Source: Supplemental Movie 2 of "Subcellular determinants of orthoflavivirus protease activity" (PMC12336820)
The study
The authors use fluorescent reporters in living cells to test what affects cutting of substrates by the proteases of dengue virus (DENV) and related viruses.

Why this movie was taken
It compares two cleavage sequences within the same cell. Human U2OS osteosarcoma cells co-express two reporters and are infected with DENV (MOI 10). Each reporter is a fluorescent protein with a nuclear localization signal, joined through a protease cleavage sequence to a transmembrane domain that anchors it in the endoplasmic reticulum; cutting frees the fluorescent part to enter the nucleus. Green is GFP with the RR|S sequence (from the viral capsid site); red is mCherry with the QR|T sequence (from the NS4A|2K site). Layout, judged from the frames: green upper left, red lower left, larger merge on the right. Widefield-type live imaging, one image every 20 min for 20 h; the printed clock runs from 4:00 to 24:00 (hours post infection). No scale is given for the movie.

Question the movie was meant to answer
Where is each reporter signal over the course of infection, and do the two differ in timing?

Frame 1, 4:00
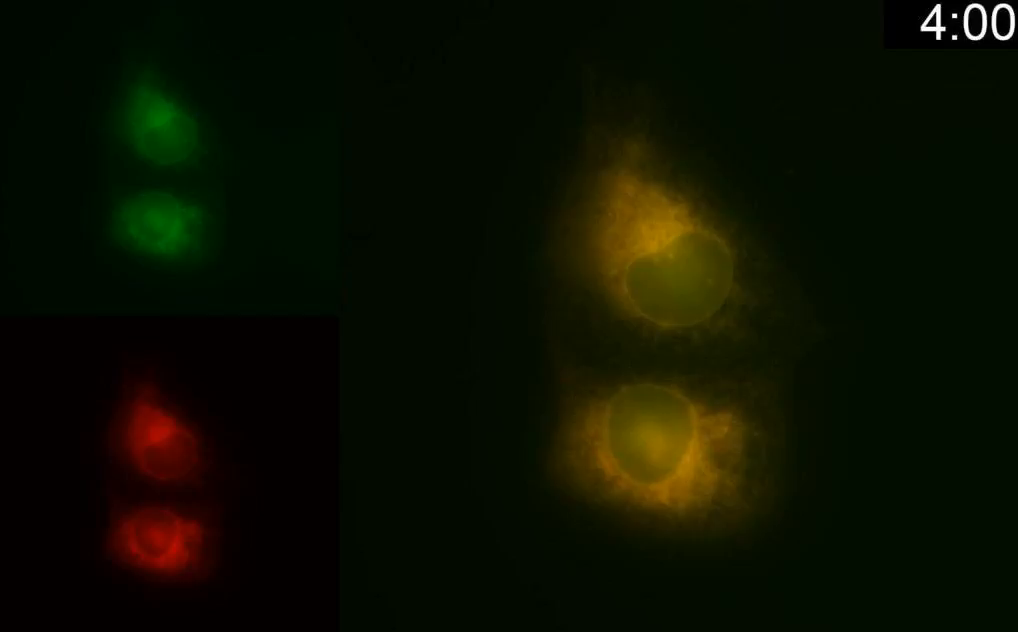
These two U2OS cells each carry a pair of membrane-tethered protease sensors, and at 4 h after infection most of both sensors still appears uncut. From other work, incoming dengue RNA is translated at the ER into a polyprotein, which the viral protease NS2B-NS3, held to the membrane by NS2B, cuts on the cytosolic side along with host enzymes. The reporters sit on the same membrane, so the protease can reach them; once cut, the freed fluorescent protein should be carried through nuclear pores by importins and accumulate in the nucleus. With a related ER-anchored reporter in U2OS cells, this move was seen after dengue infection but not in uninfected cells (PMC9640912). Because both sensors share one cell, any difference in timing should mainly reflect how well RR|S (GFP) and QR|T (mCherry) are cut, although expression and maturation could contribute.

Now both signals overlap in the perinuclear ER, massed beside the indented nucleus of one cell and around the nucleus of the other, and trace the nuclear envelope, which is continuous with the ER. The upper nucleus is dimmer than its ER. The lower nucleus has a patch of ER glow across its middle, in both signals, so its interior is about as bright as the ER and cannot yet be read. Both nuclei are relatively richer in GFP than mCherry. That could mean a little GFP is already free, but out-of-focus ER light and GFP-channel background could also explain it, so this is the baseline for judging later nuclear gain. Protease is probably still scarce this early.

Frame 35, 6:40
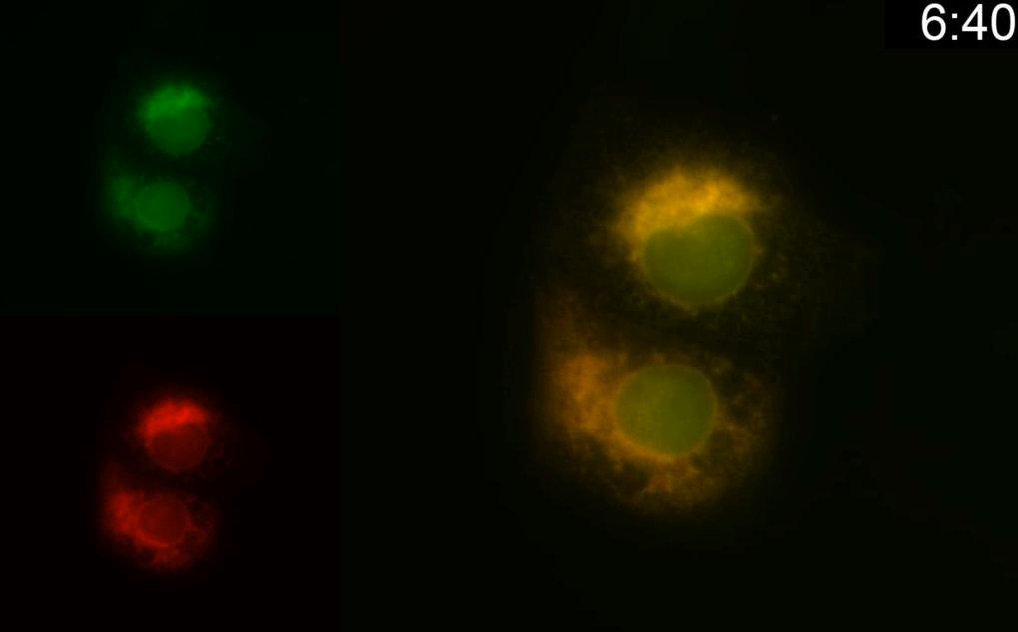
The protease has probably begun cutting the RR|S sensor in both cells while leaving most of the QR|T sensor intact. From about 6:00 nuclear GFP starts to climb, and by 6:40 it is up by roughly 15% in both nuclei, with little change in nuclear mCherry. In the lower cell, GFP fills the nucleus about as strongly as the surrounding ER, whereas mCherry still marks the ER and nuclear rim around a darker interior. That cell's ER has also become slightly richer in mCherry, as expected if GFP is leaving the membrane for the nucleus. The upper cell's ER keeps its original balance of the two sensors, so only a small part of its pool can have been cut. The ER glow over the lower nucleus cleared early, partly through focus, and GFP background fell, yet nuclear GFP remained and then rose; this makes the out-of-focus or background explanation less likely, though not excluded for so small a gain.

Meanwhile the upper cell's ER gathered into a compact cap at the nuclear indentation, mostly after 5:40, carrying both sensors. This could be cell movement and shape change or early viral ER remodelling; the sensors cannot distinguish them.

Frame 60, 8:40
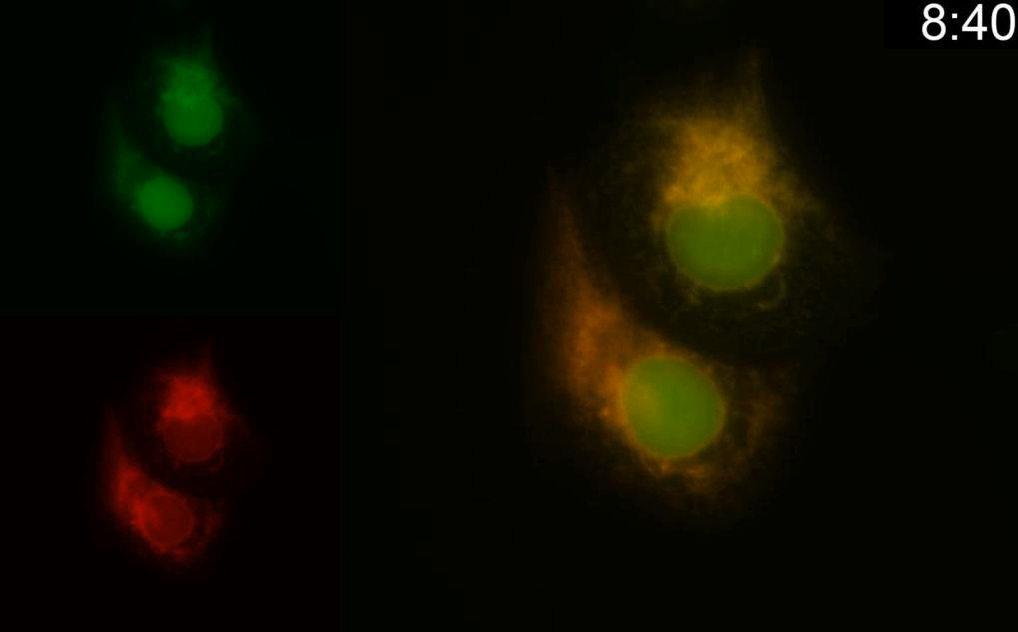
Cutting of the RR|S sensor is now clear in both cells, while the QR|T sensor remains mostly tethered. Nuclear GFP rises steadily, with a stronger gain after about 8:00. It now exceeds the ER signal in the lower cell and matches or exceeds it in the upper cell, which has nearly caught up. Out-of-focus ER light cannot easily make a nucleus brighter than the ER around it, so import of freed GFP is the better explanation. mCherry still marks the ER and nuclear rim around dimmer interiors, making a general leak of membrane proteins or a ruptured envelope unlikely. Protease is probably accumulating as viral RNA is translated, reaching a level that cuts RR|S well but QR|T little.

The upper cell's ER cap has loosened and spread outward into a pointed extension, while the lower cell's ER has stretched into a tapering tail. Both sensors follow these changes, so the earlier cap now looks more like reversible cell-shape change than lasting viral remodelling. The spreading also contributes to the cap's dimming, so that loss is not all cleavage.

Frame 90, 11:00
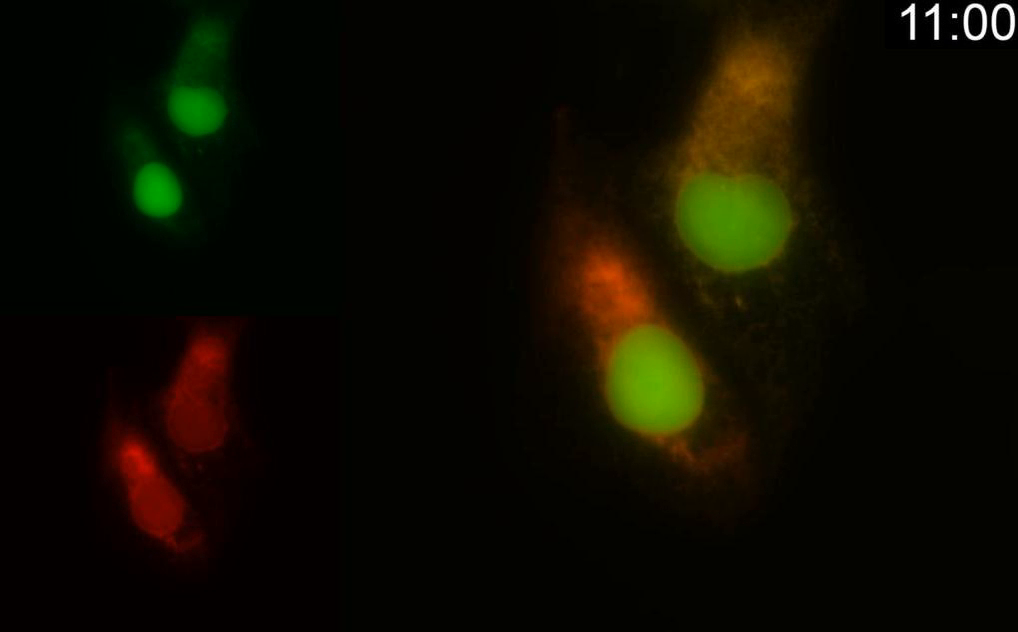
Protease now appears abundant enough to free much of the RR|S sensor. In both cells nuclear GFP climbs throughout and far outshines the ER, while ER-held GFP falls, as expected if the tethered pool is moving into the nucleus. The lower cell still leads: its ER is left mostly with mCherry, whereas the upper cell's ER keeps a mixture of both sensors, probably because it has less protease or more uncut GFP sensor. Some of the upper ER's dimming comes from stretching into a long extension, since its mCherry thins too.

The lower cell has probably begun cutting QR|T as well. Its nuclear mCherry, flat until about 9:00, rises from about 10:00 and is up by roughly a third at 11:00; the interior becomes even and the mCherry rim no longer stands out. The rise also appears on the side of the nucleus away from the ER, so overlying ER light is a poor explanation. The upper nucleus gains GFP nearly as strongly with hardly any mCherry gain, which makes GFP bleed-through unlikely and shows that QR|T is still largely uncut there.

From about 10:00 the lower cell's ER gathers into a compact, mCherry-rich mass beside the nucleus as its tail fades. This could reflect cell-shape change or viral ER remodelling; local brightening there does not indicate cleavage.

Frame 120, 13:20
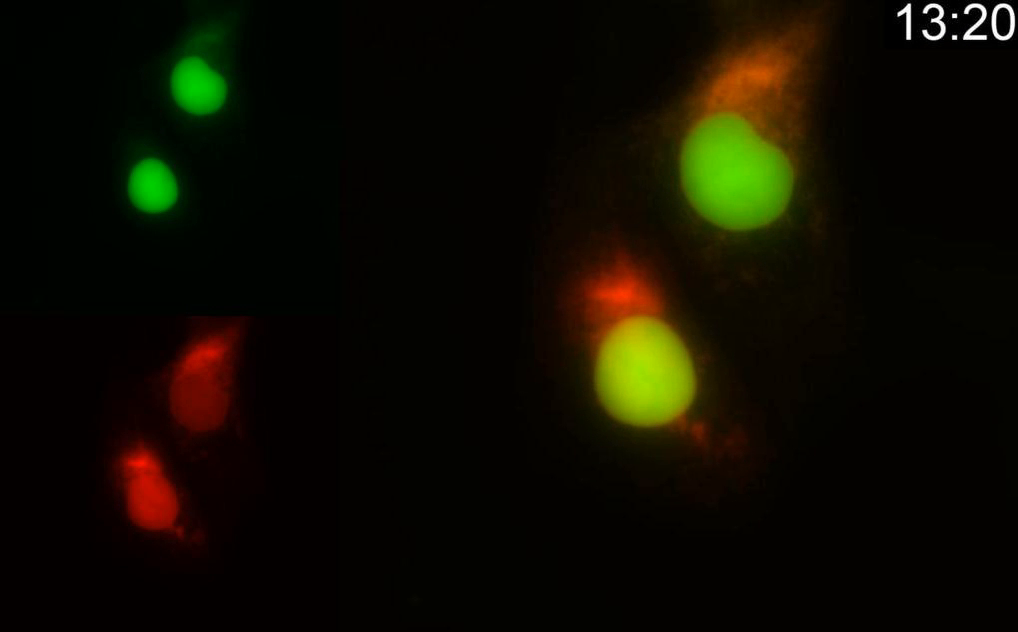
The lower cell's protease is now freeing QR|T as well as RR|S. Its nuclear mCherry rises steadily, by about 60% over this interval, and fills the interior evenly, leaving the rim hard to distinguish. The ER has meanwhile drawn into a tighter mass beside the nucleus that is still slightly brighter in mCherry, so much QR|T sensor remains tethered. GFP bleed-through cannot explain the gain, because the upper nucleus gains even more GFP here with only a third as much mCherry. In this cell nuclear mCherry began to climb about four hours after nuclear GFP did, probably because a poorer substrate needs more protease or longer exposure. Nuclear GFP slows toward a plateau by 13:20 as its ER signal nears the background, so the RR|S pool is probably close to spent.

The upper cell continues to free RR|S: its nucleus gains GFP quickly from about 11:40, as its ER becomes relatively richer in mCherry. Its ER has regathered at the nuclear indentation and outshines the nucleus in mCherry. From about 12:20, however, nuclear mCherry edges up by roughly a fifth, so slight QR|T cutting may be starting here too, about two hours after the lower cell.

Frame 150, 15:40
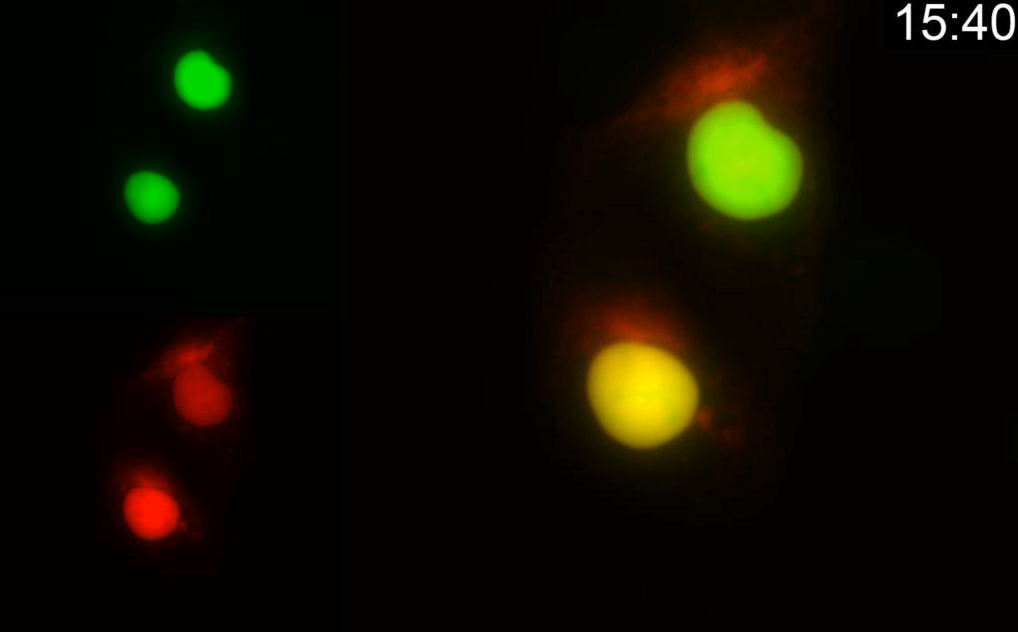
The lower cell's protease is now emptying the QR|T pool from the ER. Nuclear mCherry climbs steadily, passes the brightest ER at about 14:00 and by 15:40 clearly outshines it, while the ER mass fades, most obviously after 15:00. Loss from the ER with matching nuclear gain is what cleavage and import predict, although softer focus or some ER spreading may add to the fading. The nucleus reached one and a half times its brightest ER in GFP at about 7:40 and in mCherry at about 15:20, a lag of seven to eight hours. Total nuclear GFP rises only about 3% here and stays mostly below the display limit, so most of the RR|S sensor is probably already cut.

The upper cell follows the same order later. Its ER loses most of its remaining GFP and is left mainly with mCherry, so RR|S cutting is nearing completion; its nuclear GFP reaches the display limit in the centre from about 14:00. Its nuclear mCherry rises by about 60% through the interval, to roughly match the brightest ER at 15:40. QR|T cutting is therefore under way, because the earlier large GFP gain brought little mCherry signal with it, though the ER is also spreading into a thinner band. The repeated order favours substrate preference, with protease level probably setting each cell's timing.

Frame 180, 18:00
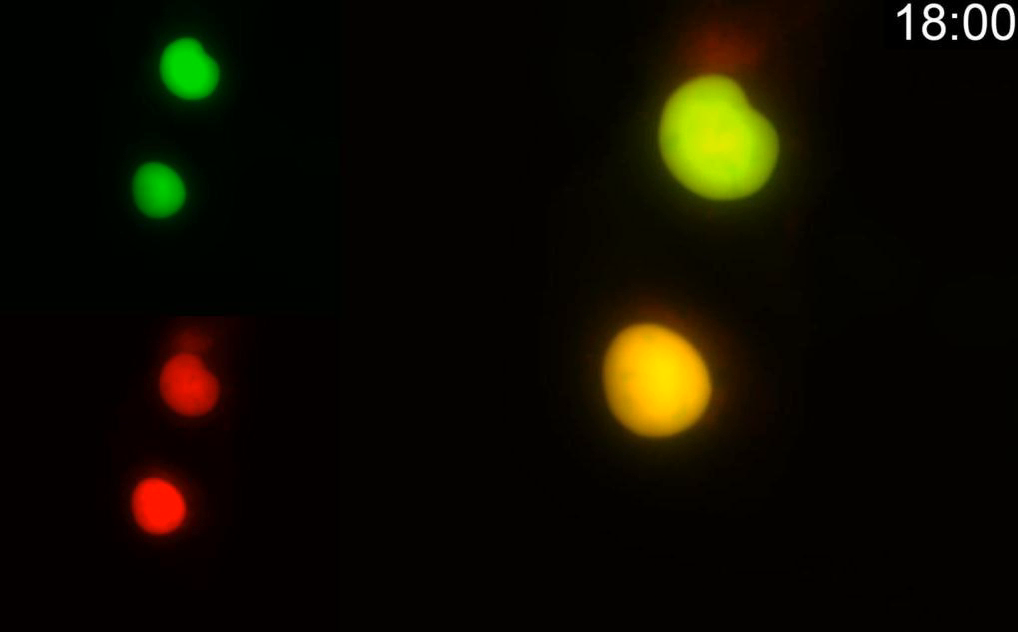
The protease is now clearly freeing QR|T mCherry in the upper cell as well, while the lower cell has nearly run out of tethered sensor. In the upper cell, nuclear mCherry rises gradually and outshines the brightest ER from about 16:20. The ER band fades over the same period, most strongly after 17:00, to a faint patch beside the indentation. The centre of this nucleus is at the GFP display limit, but its thinner, unclipped outer zone keeps a level GFP signal while mCherry climbs, so bleed-through explains this gain poorly. Softer focus may exaggerate the ER loss. Nuclear signal reached one and a half times the brightest ER at about 10:20 for GFP and 17:20 for mCherry, so QR|T trails RR|S by about seven hours, much as in the lower cell.

In the lower cell, the remaining mCherry ER shrinks to a faint halo by 18:00, and more of its nucleus reaches the mCherry display limit. Nuclear GFP dims by about 9% until 17:00 and then partly recovers. The nucleus widens and narrows again over the same time, and its total GFP stays constant, so a flattening nucleus explains the dip better than bleaching or turnover. Both nuclei keep smooth, sharp edges and hold both proteins, so their envelopes appear intact, and the upper nucleus is still importing mCherry.

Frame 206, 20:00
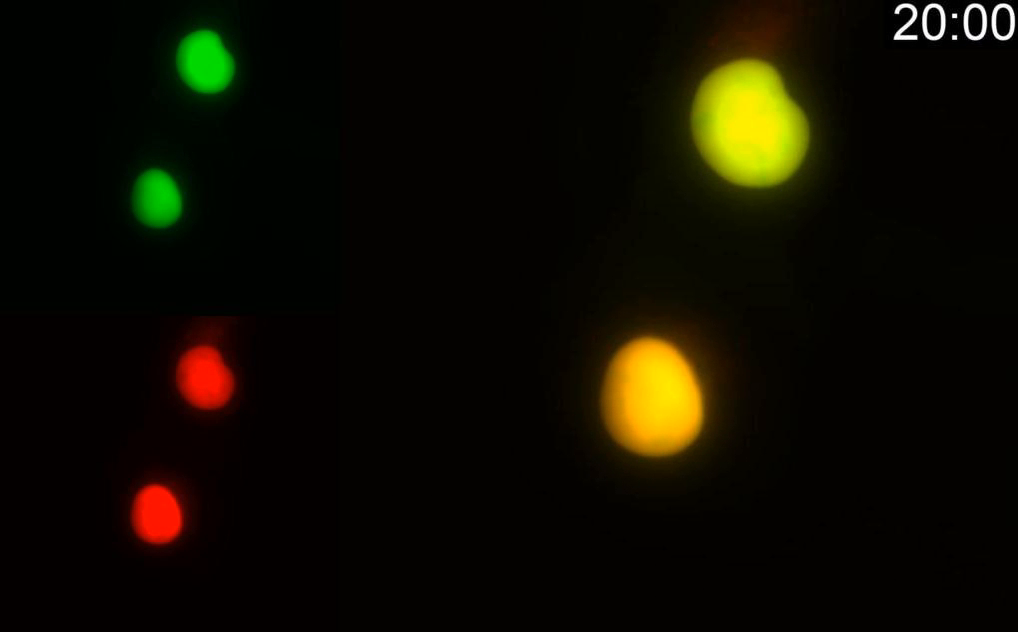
The protease continues to free QR|T mCherry in the upper cell, whereas the lower cell has little tethered sensor left to cut. The upper nucleus gains mCherry steadily throughout; its centre reaches the display limit at about 19:00, but the unclipped outer zone keeps brightening, by about 13% over the two hours, while GFP there stays level. The balance inside therefore still shifts toward mCherry. Its ER patch thins into a dim streak leading away from the indentation. Cleavage explains the paired gain and loss, but this cell is also close to the edge of the view, so some ER may have spread or passed out of sight.

In the lower cell, the mCherry halo fades further, and nuclear mCherry is at the display limit, so a further small gain could not be seen. Nuclear GFP is steady, within about 2% in total, consistent with an exhausted RR|S pool and a stable freed protein. This nucleus narrows into an egg shape as the two nuclei move apart, probably because the cell is changing shape. Both nuclei still retain both proteins, with no sign of envelope rupture.

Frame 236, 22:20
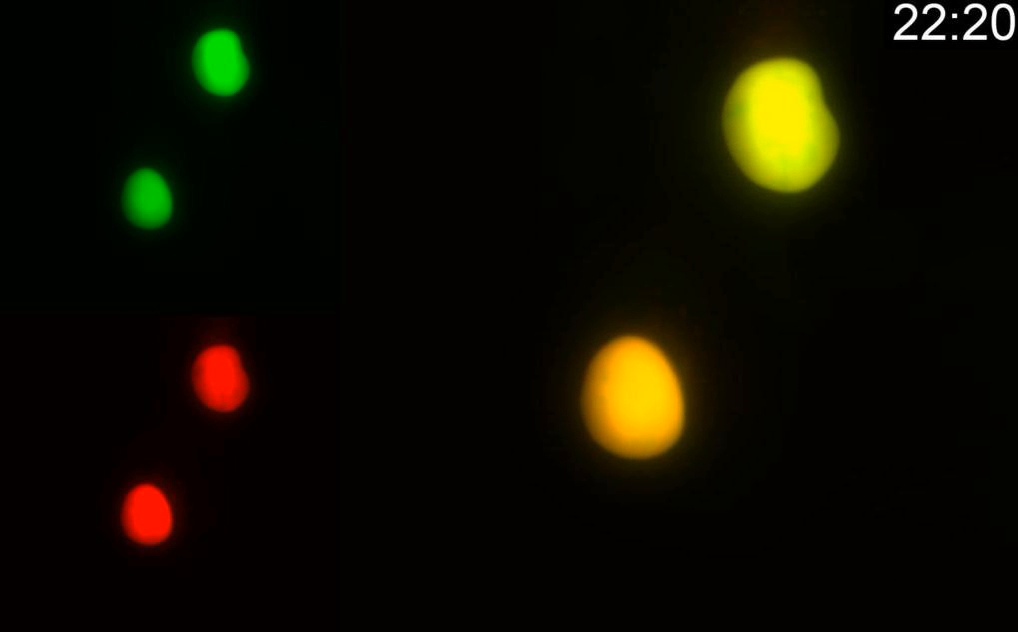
The system is approaching its endpoint: the upper cell's protease is probably cutting the last of its QR|T sensor, while the lower cell has almost nothing left to release. The upper nucleus still gains mCherry, but slowly and mostly before about 21:00, as its mCherry-marked ER streak fades to a trace. Its unclipped outer zone levels off too, so the slowdown is not just the display limit reached in the centre. It fits a dwindling tethered pool rather than loss of protease activity, although ER beyond the edge of the view cannot be counted.

In the lower cell, total GFP holds steady within a few percent, mCherry stays at the display limit, and only a trace of mCherry halo remains. Imported protein therefore persists for hours after its supply is spent, so the nuclear signal records accumulated cutting, not current protease activity.

The nuclei drift further apart and the upper one lengthens slightly, probably as the cells move and change shape. Both still retain both proteins behind smooth edges, with no sign of envelope rupture or death.

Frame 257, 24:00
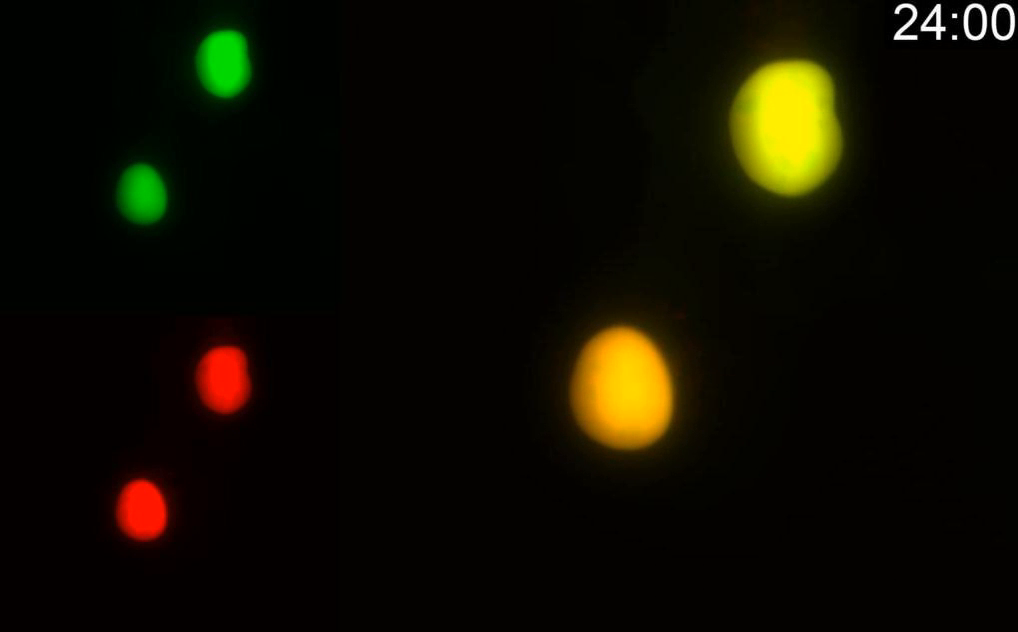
Sensor cutting has reached a visible plateau in both cells. GFP and mCherry remain concentrated in the nuclei with no clear further gain, and only a faint mCherry trace lies beside the upper nucleus. With so little tethered substrate left, continued protease activity would add almost nothing, so the plateau does not show that the enzyme has stopped. The display limit could still hide a small mCherry gain, especially in the lower nucleus.

The lower nucleus keeps a higher mCherry-to-GFP balance than the upper. This endpoint probably reflects how much of each sensor the cells made and retained, rather than which sequence is cut better. That preference shows in the timing: RR|S release led QR|T release in both cells, by about four to six hours when the starts of nuclear rise are compared and by about seven when each nucleus clearly outshines its ER. Slower QR|T cutting is the likeliest cause. In the study's companion movie, GFP and mCherry both carrying QR|T left the ER together, so the fluorophores alone do not explain the lead, though this movie has no swapped pair or uninfected cell.

The nuclei drift slightly but stay smooth-edged and filled. In infected Huh-7 cells dengue depletes several nucleoporins by 24 h (PMC7354628); any such change here has not let the freed proteins leak out visibly.

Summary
Dengue protease NS2B-NS3 works at the ER membrane, where both sensors are tethered. Cutting frees each fluorescent protein for import into the nucleus, so a signal lost from the ER and gained in the nucleus reports cleavage. At 4:00 both sensors lie mainly in the ER and nuclear envelope of two neighbouring U2OS cells. RR|S cutting is suggested in both by 6:40 and clear by 8:40, when nuclear GFP matches or exceeds the ER while mCherry still marks the ER and nuclear rims. Nuclear mCherry starts to rise at about 10:20 in the lower cell and 12:20 in the upper, and passes the brightest ER at about 14:00 and 15:40 to 16:20. By 20:00 little tethered sensor remains, and by 24:00 both nuclei hold both proteins at a plateau. The likeliest explanation is that protease accumulates with viral translation and cuts the better substrate first. Protease itself is not labelled, and the plateau records spent substrate rather than lost activity.

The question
Both signals begin in the ER and end in the nucleus, but GFP (RR|S) moves first. Its lead over mCherry (QR|T) is about four hours in the lower cell and six in the upper from start to start, and about seven in both by the time each nucleus clearly outshines its ER. The clearest frames are 8:40, with GFP nuclear and mCherry still in the ER, and 15:40, with mCherry nuclear in the lower cell but still divided between ER and nucleus in the upper. At 20:00 and 24:00 both are nuclear. In the companion movie, where GFP and mCherry both carry QR|T, the two move together in each of four cells, with nuclei passing the ER at about 13:00 to 15:00; this makes a fluorophore effect unlikely. In other work in mosquito cells, dengue protease cut a capsid RR|S reporter but not one carrying a QR|T site (PMC11614287). The movie answers location and order clearly, but exact delays only partly: there are two cells, no swapped pair or uninfected cell, and ER movement, focus and display limits (GFP in the upper nucleus from about 14:00, mCherry in the lower from about 15:40) affect the measurements.

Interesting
First, the lower cell is about two to two and a half hours ahead for both sensors when nucleus and ER are compared, while the lag between sensors is similar. Its protease may accumulate faster, or its sensor load may be smaller. The difference is clear, the cause uncertain. Measuring NS3 and total reporter per cell across many cells, with swapped fluorophores, would test this.

Second, the ER pools are not visibly refilled, and the lower nucleus's total GFP stays within about 6% from 13:20 to 24:00. Its brief dimming near 17:00 came as the nucleus widened, so strong bleaching or turnover is unlikely. New sensor may be cut immediately, or infection may suppress its synthesis. My confidence in either is low. An uncleavable sensor, puromycin labelling and a freely nuclear GFP control would separate these.

Third, the ER repeatedly gathers beside the nucleus: at the upper cell's indentation, reversibly, and in the lower cell from about 10:00, as its nuclear mCherry begins to rise. This may be ordinary cell-shape change or viral membrane remodelling; a related reporter showed perinuclear ER signal increasing in infected but not uninfected cells (PMC9640912). The gathering is clear, a viral role speculative. Uninfected cells with an uncut ER marker, then dsRNA and NS3 staining or correlative electron microscopy, would test it.

